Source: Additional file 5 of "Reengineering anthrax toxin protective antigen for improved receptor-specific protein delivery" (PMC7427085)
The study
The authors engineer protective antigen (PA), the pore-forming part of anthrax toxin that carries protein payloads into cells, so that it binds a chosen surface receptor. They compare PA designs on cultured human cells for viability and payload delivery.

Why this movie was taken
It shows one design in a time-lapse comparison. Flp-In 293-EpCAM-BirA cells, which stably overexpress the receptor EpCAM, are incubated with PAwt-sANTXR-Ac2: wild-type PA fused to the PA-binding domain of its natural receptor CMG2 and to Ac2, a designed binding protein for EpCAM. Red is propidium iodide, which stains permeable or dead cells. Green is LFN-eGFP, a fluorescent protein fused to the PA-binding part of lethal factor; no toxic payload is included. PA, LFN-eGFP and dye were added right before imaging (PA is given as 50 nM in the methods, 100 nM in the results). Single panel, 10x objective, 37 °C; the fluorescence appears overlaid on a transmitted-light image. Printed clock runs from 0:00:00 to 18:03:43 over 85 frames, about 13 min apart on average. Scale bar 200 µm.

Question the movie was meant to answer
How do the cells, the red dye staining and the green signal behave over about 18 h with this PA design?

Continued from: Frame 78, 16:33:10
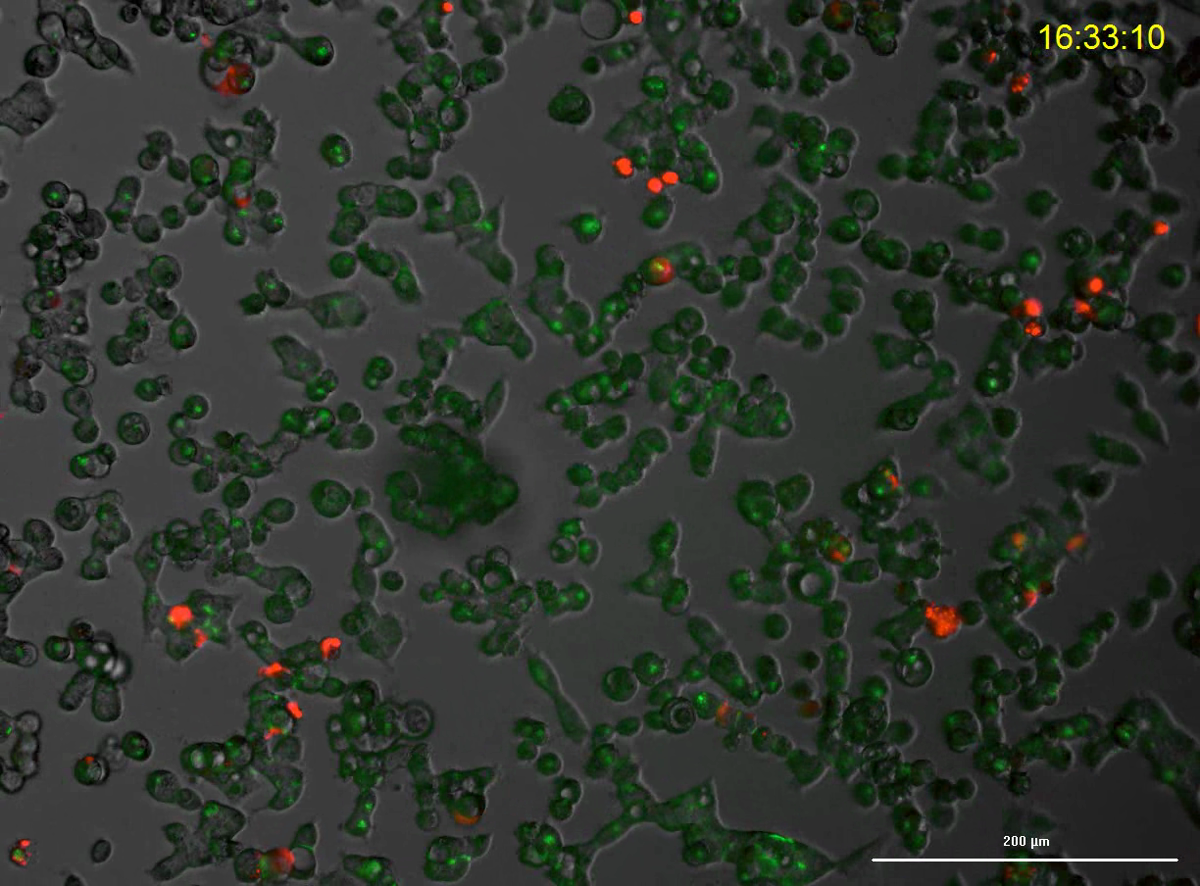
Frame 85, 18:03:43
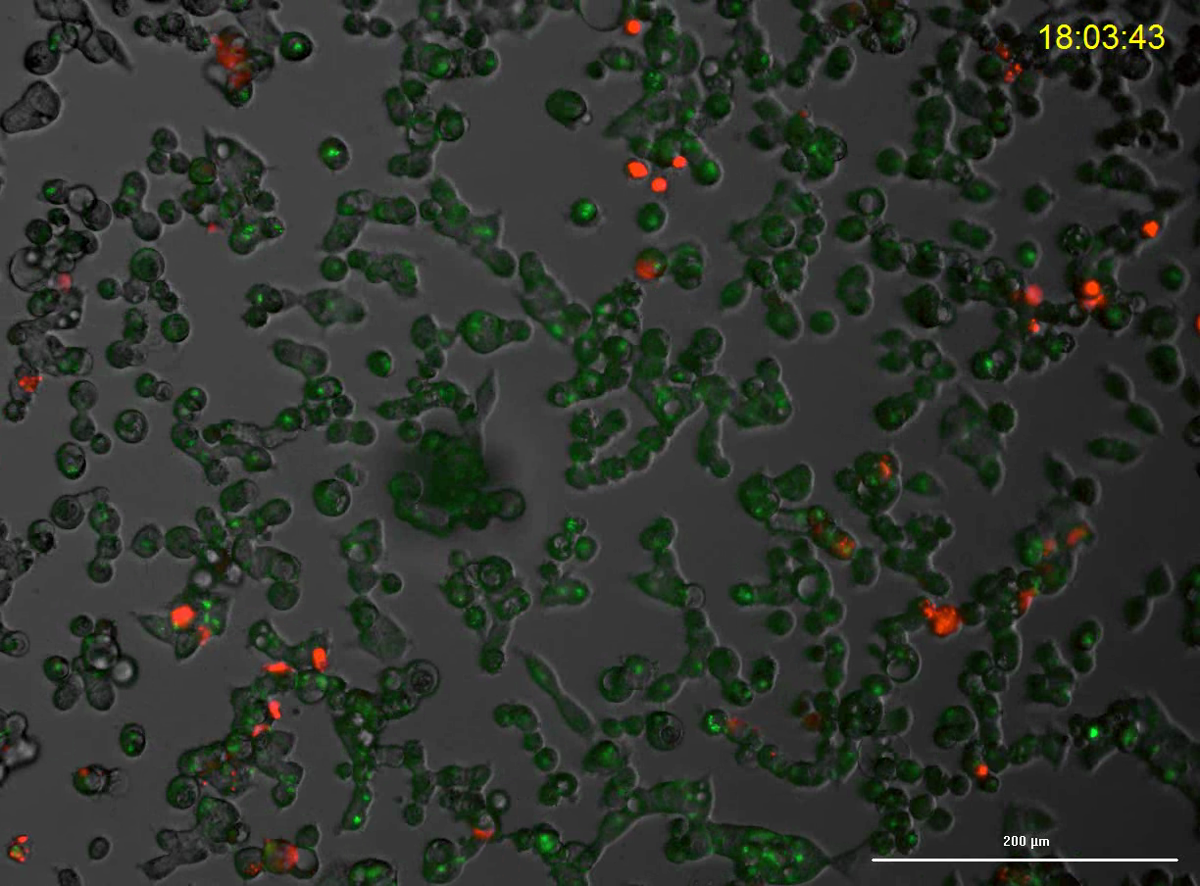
The layer finishes 18 h largely intact, with cells holding LFN-eGFP in bright patches while a few more membranes fail. One compact propidium iodide signal appears in the lower-right cell chain by 17:38 and persists. Near the left margin, a rounded cell that is faintly stained from about 16:45 brightens and breaks into spots by the end, a gradual entry that suggests slow late-apoptotic leakage more than sudden rupture. A second, blurred dye-positive body just above it also grows clearer over this interval. Dye-positive regions end at about thirty to forty, depending on how faint a signal is counted, against about two dozen at the start.

The upper-left corpse moves off the rounded cell it had overlapped, and that cell is again dye-free with LFN-eGFP puncta, so it never lost membrane integrity. At upper centre, the dye-positive body likewise overlaps its LFN-eGFP-bearing neighbour less, so separation explains the falling double label better than payload leakage. The large flat cell near the bottom keeps its puncta and gains pale vacuole-like spaces, still without dye, while the flat cell above the central clump rounds up and other groups regroup.

PA on EpCAM, without toxic cargo, has therefore not caused mass lysis here. Retained puncta show payload association and probably uptake, not cytosolic delivery, and modest toxicity or slowed growth would need comparison with untreated cells.

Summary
PA fused to Ac2 is designed to dock on EpCAM. In other work, cleaved PA assembles into a ring that binds LFN, is endocytosed and becomes a pore in acidic endosomes. At 0:00, LFN-eGFP glows through the medium, cells are rounded or short, and about two dozen of several hundred already contain propidium iodide. The medium glow drops by about a quarter in the first 25 minutes, together with an optical change, then declines steadily until it is no longer visible at about 13 h. Small bright LFN-eGFP patches appear by 4:43, sharpen by 7:05 and persist in spread cells to 18:03, probably as endosomes or lysosomes.

Membrane failure stays sporadic: one cell stains between 3:26 and 3:51, a rounded one between 8:48 and 9:01, a granular, payload-bearing remnant at about 16:20, and single bodies at other times. Dye-positive bodies rise slowly, from about two dozen to about thirty by 7 h and thirty to forty at the end. Some double-labelled cells at later times are corpses overlapping living neighbours. Living cells keep spreading, retracting and regrouping into chains and clusters.

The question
Most cells survive about 18 h with this PA design. They exclude propidium iodide and keep changing shape, and dye entry never spreads through the layer (compare 0:00, 9:27 and 18:03). The companion movie of PAm-Ac2, which lacks the receptor domain, shows what spreading looks like: on the same clock its dye-positive regions rise about sixfold, from about 18 to over 110, with a steep increase after about 6 h. This agrees with the report that the receptor domain prevents lysis by stabilizing the prepore (PMC10192448), although the two designs also differ in the PA itself.

LFN-eGFP ends in cell-associated patches (4:43, 14:11, 18:03), probably reflecting binding and uptake. The PAm-Ac2 movie ends without such bright patches, so they depend on the PA design or on cell survival. Its medium fades to a similar extent, so the fading medium, which bleaching or display scaling could cause, is not evidence of uptake.

The movie answers the descriptive question clearly for dye and general behaviour, but only partly for payload. At 10x it cannot separate surface, endosomal and cytosolic LFN-eGFP. Without untreated or receptor-negative cells here, it cannot establish EpCAM specificity or exclude mild toxicity.

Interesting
First, LFN-eGFP stays in bright puncta for hours, including in the large flat cell near the bottom at 18:03. With this same PA design, LFN-eGFP is reported to be trapped in endosomes because eGFP is too stable to unfold and pass through the pore (PMC8401532), so the puncta are probably trapped payload. Confocal imaging with lysosome markers, beside a less stable cargo and a cytosolic delivery assay, would test it here.

Second, the lower-left flat cell keeps a propidium iodide-positive body beside its puncta through 14:11 and 18:03. Epithelial cells elsewhere can ingest apoptotic cells (PMC7448217), and these epithelial-like cells may do the same. Confidence is low, since the corpse may lie on top, as one at upper left apparently does when it slides across a living cell after 14:11. Z-stacks with membrane and acid-sensitive corpse dyes would tell.

Third, the layer leaves wide bare areas at 18:03 and gathers into chains and clusters, without obvious expansion. EpCAM-driven cell contact, poor attachment or slowed division could explain this. The pattern is visible, its cause uncertain. Cell counts and division tracking with and without PA, Ac2 alone and EpCAM would separate these.

